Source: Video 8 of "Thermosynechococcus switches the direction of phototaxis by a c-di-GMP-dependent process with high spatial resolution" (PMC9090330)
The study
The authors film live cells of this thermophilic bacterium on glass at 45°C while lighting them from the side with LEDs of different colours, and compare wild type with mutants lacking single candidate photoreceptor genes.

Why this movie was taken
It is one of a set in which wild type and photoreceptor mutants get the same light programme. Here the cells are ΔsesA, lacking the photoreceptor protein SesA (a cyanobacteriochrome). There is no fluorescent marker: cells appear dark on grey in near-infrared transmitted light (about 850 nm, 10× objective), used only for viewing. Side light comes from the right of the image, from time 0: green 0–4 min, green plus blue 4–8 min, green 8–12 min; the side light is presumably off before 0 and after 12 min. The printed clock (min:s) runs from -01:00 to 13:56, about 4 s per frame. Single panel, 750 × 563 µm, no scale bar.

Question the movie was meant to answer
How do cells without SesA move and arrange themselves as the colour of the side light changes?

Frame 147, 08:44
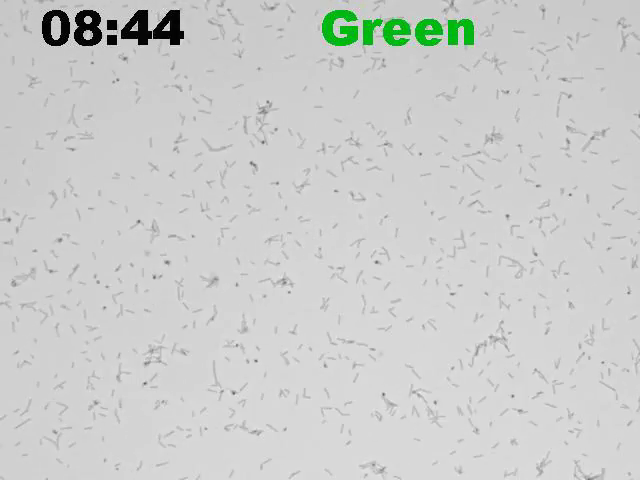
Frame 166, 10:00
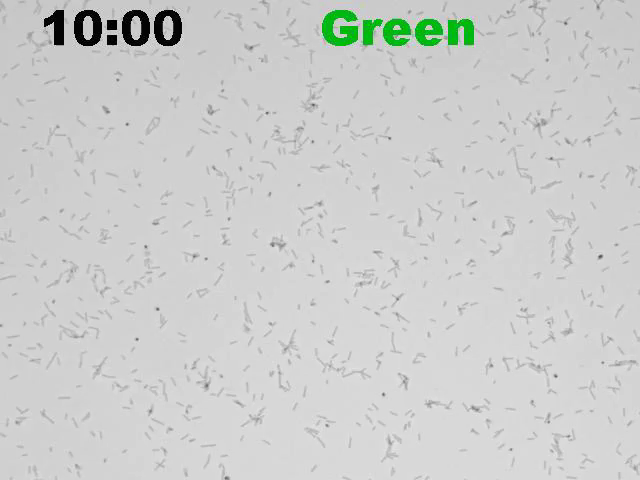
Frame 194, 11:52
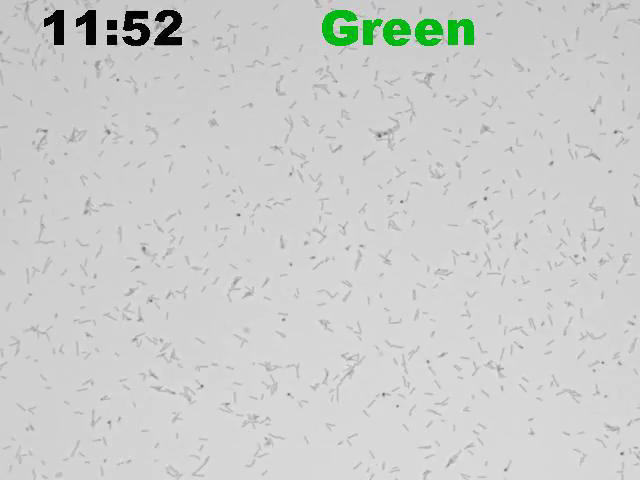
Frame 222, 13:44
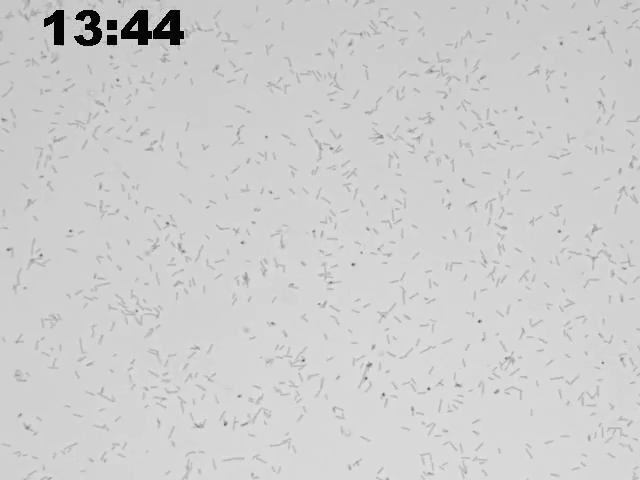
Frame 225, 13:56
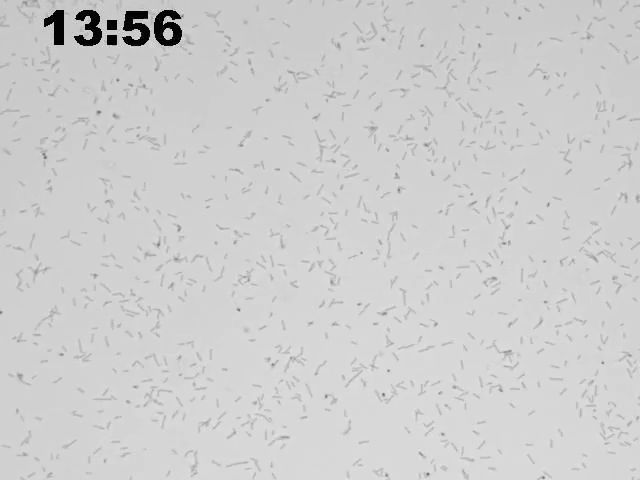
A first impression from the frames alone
Lights-off nearly arrests crawling for tens of seconds, then motility recovers in the dark. Single rods drop from about 1 to 0.3 µm/s within seconds of 12:00, hardly move by 12:30, and recover slowly to about 0.65 µm/s by 13:56 with no shared heading. Darkness itself does not stop them, because they crawled at about 1 µm/s before time 0. The pili therefore seem to react to the sudden loss of light and then adapt. A switch of ATP supply from photosynthesis to respiration is plausible but not measured; a signalling reset is an alternative. The notes say wild type does the same, so SesA is not involved.

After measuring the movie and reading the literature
Lights-off briefly stalls crawling, then partly recovers
When all side light goes off, these crawling cyanobacteria slow three- to sixfold within about 15 to 40 seconds and then partly recover in the dark without a preferred direction, in 7 of 8 lights-off events filmed in normal cells and three single mutants; why they do so was not tested.

The cause was not tested: these films contain no ATP reading, inhibitor, ramped dimming or pilus-null floor. What they show is behaviour.

These bacteria crawl by extending and retracting pili. The first reader noticed that crawling nearly stops when side light goes off, then returns in darkness. That is confirmed. In ΔsesA the median step speed falls from 0.99 to about 0.25 µm/s within 15 s of 12:00, bottoms at 0.22 near 38 s and reaches 0.48 by the end. Frame difference, which needs no tracking, falls to 45% and recovers with the same timing. Single rods and clumps both slow; rods still creep at the nadir. Heading bias disappears and stays absent.

The event repeats in all five other movies opened. Of eight lights-off events, all fall halfway within 8-14 s; seven drop 2.8- to 6-fold and partly recover. The eighth, wild type already clumped after green plus blue, drops only 1.5-fold and hardly recovers. In ΔsesB most single rods were stuck beforehand and only clumps show the fall. Removing blue alone causes no sustained arrest in four of four movies, though ΔsesA and, faintly, ΔsesC dip briefly.

Darkness also has a lasting effect. In both 4-min dark spells wild type stayed near half its lit speed. Faster crawling before time 0 is not a clean dark baseline, since earlier lighting is not stated in the Methods read. On relighting, speed rose in about 12 s and direction in about 27 s in Video 5, but Video 6 showed no rise.

An energy shortfall is my leading inference, at about even odds: ATP falls immediately after darkening in another cyanobacterium, and losing SesA, SesB or SesC singly does not abolish the stall. A signalling response is a serious rival, because adding light at time 0 also slows all three mutants for a while, which energy loss does not predict. An ATP sensor, inhibitors and ramped dimming would separate them.

The paper plots the stall without describing it in the passages I read: kymograph traces turn vertical at lights-off in Figs 2F and 3D (text). In Synechocystis, switching green off removes bias and lowers speed by about 40%. So the slowdown is a known kind of effect; the rapid undershoot with partial recovery is what I did not find in print. Interest is moderate: it is robust and easy to test, but partly visible in the paper's figures and physiologically unsurprising.

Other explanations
1. Signalling step response (photophobic-like) with adaptation, through an untested receptor or photosynthetic redox. For: undershoot then recovery; short dips when light is added at time 0 (ΔsesA, ΔsesB, ΔsesC) and when only blue is removed (ΔsesA, slightly ΔsesC), which an energy drop does not predict. Against: seen in each single ses mutant; dark speed stays low for 4 min, so adaptation is incomplete. About 35%; may coexist with an energy drop.
2. c-di-GMP change. Against: similar course in ΔsesA, ΔsesB and ΔsesC and after green or green+blue; c-di-GMP was not measured here and ΔsesA is not c-di-GMP-free (Fig. 3C). About 7%.
3. Stage cooling when LEDs go off. Against: thermoplate at 45°C, and 7 of 8 events recover with the LED still off. Temperature not recorded. About 5%.
4. Imaging, tracking or clump artefact. Against: segmentation-free difference, sharpness, size classes and repeats. About 2%.
5. Permanent dark slowing without a transient. Rejected in WT v5: MSD at 5 s 16.5 lit, 2.4 nadir, 8.4 plateau µm². The weak v6 event alone would fit it. About 1%.

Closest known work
Nearest: PMC5340875 (Chau 2017, passages opened), Synechocystis, green LED off 20 min: bias drops to near zero, single-cell speed drops about 40%, both restored on relighting; after white light speed is kept in the dark. Same: removing green light removes bias and lowers pilus-driven speed, and cells keep moving in the dark. Left as new: the species, the roughly three- to sixfold undershoot at 20-40 s and the partial recovery within 2 min, which the passages read (bias quantified over at least 100 s) do not resolve.
PMC10365998 (passages opened): ATP drops to 0.4 mM immediately after light-off in Synechococcus elongatus; no motility.
PMC13383048 (passages opened): Phormidium lacuna filaments move faster in dark (130 against 48 µm/min) and light-to-dark steps can reverse them; the opposite sign of steady speed.
PMC3763999 (passages opened): no light-off speed data in them. PMC12288463 (review, passages opened): pilus motors use ATP; photosynthetic electron transport suggested as an input to light-direction sensing.
PMC9090330 (source): kymographs only.
Nakane and Nishizaka 2017 is cited by the source for the ON delay; not found by search, not opened.

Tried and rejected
First tracking script returned nothing; replaced. Repeated frames in v5 and v6 (90 and 92) removed before timing. Rejected: focus or playback artefact; clump-only slowing in ΔsesA, ΔsesC and WT (in ΔsesB the fall is in clumps because singles were already stuck); SesA-specific effect; blue-off as an equal trigger. A uniform "fourfold" size in the first draft was dropped: the range is 1.5 to 6. A general claim that relighting restores speed in 10 s was dropped: 1 of 2. The link-to-distant-frame null (1.2-1.9 µm/s in most movies) is unreliable in ΔsesB, where stuck cells link to themselves. A check output was cut before v5 and v6 size classes. Searches for a published lights-off stall with recovery gave no direct match, in openly licensed papers only.

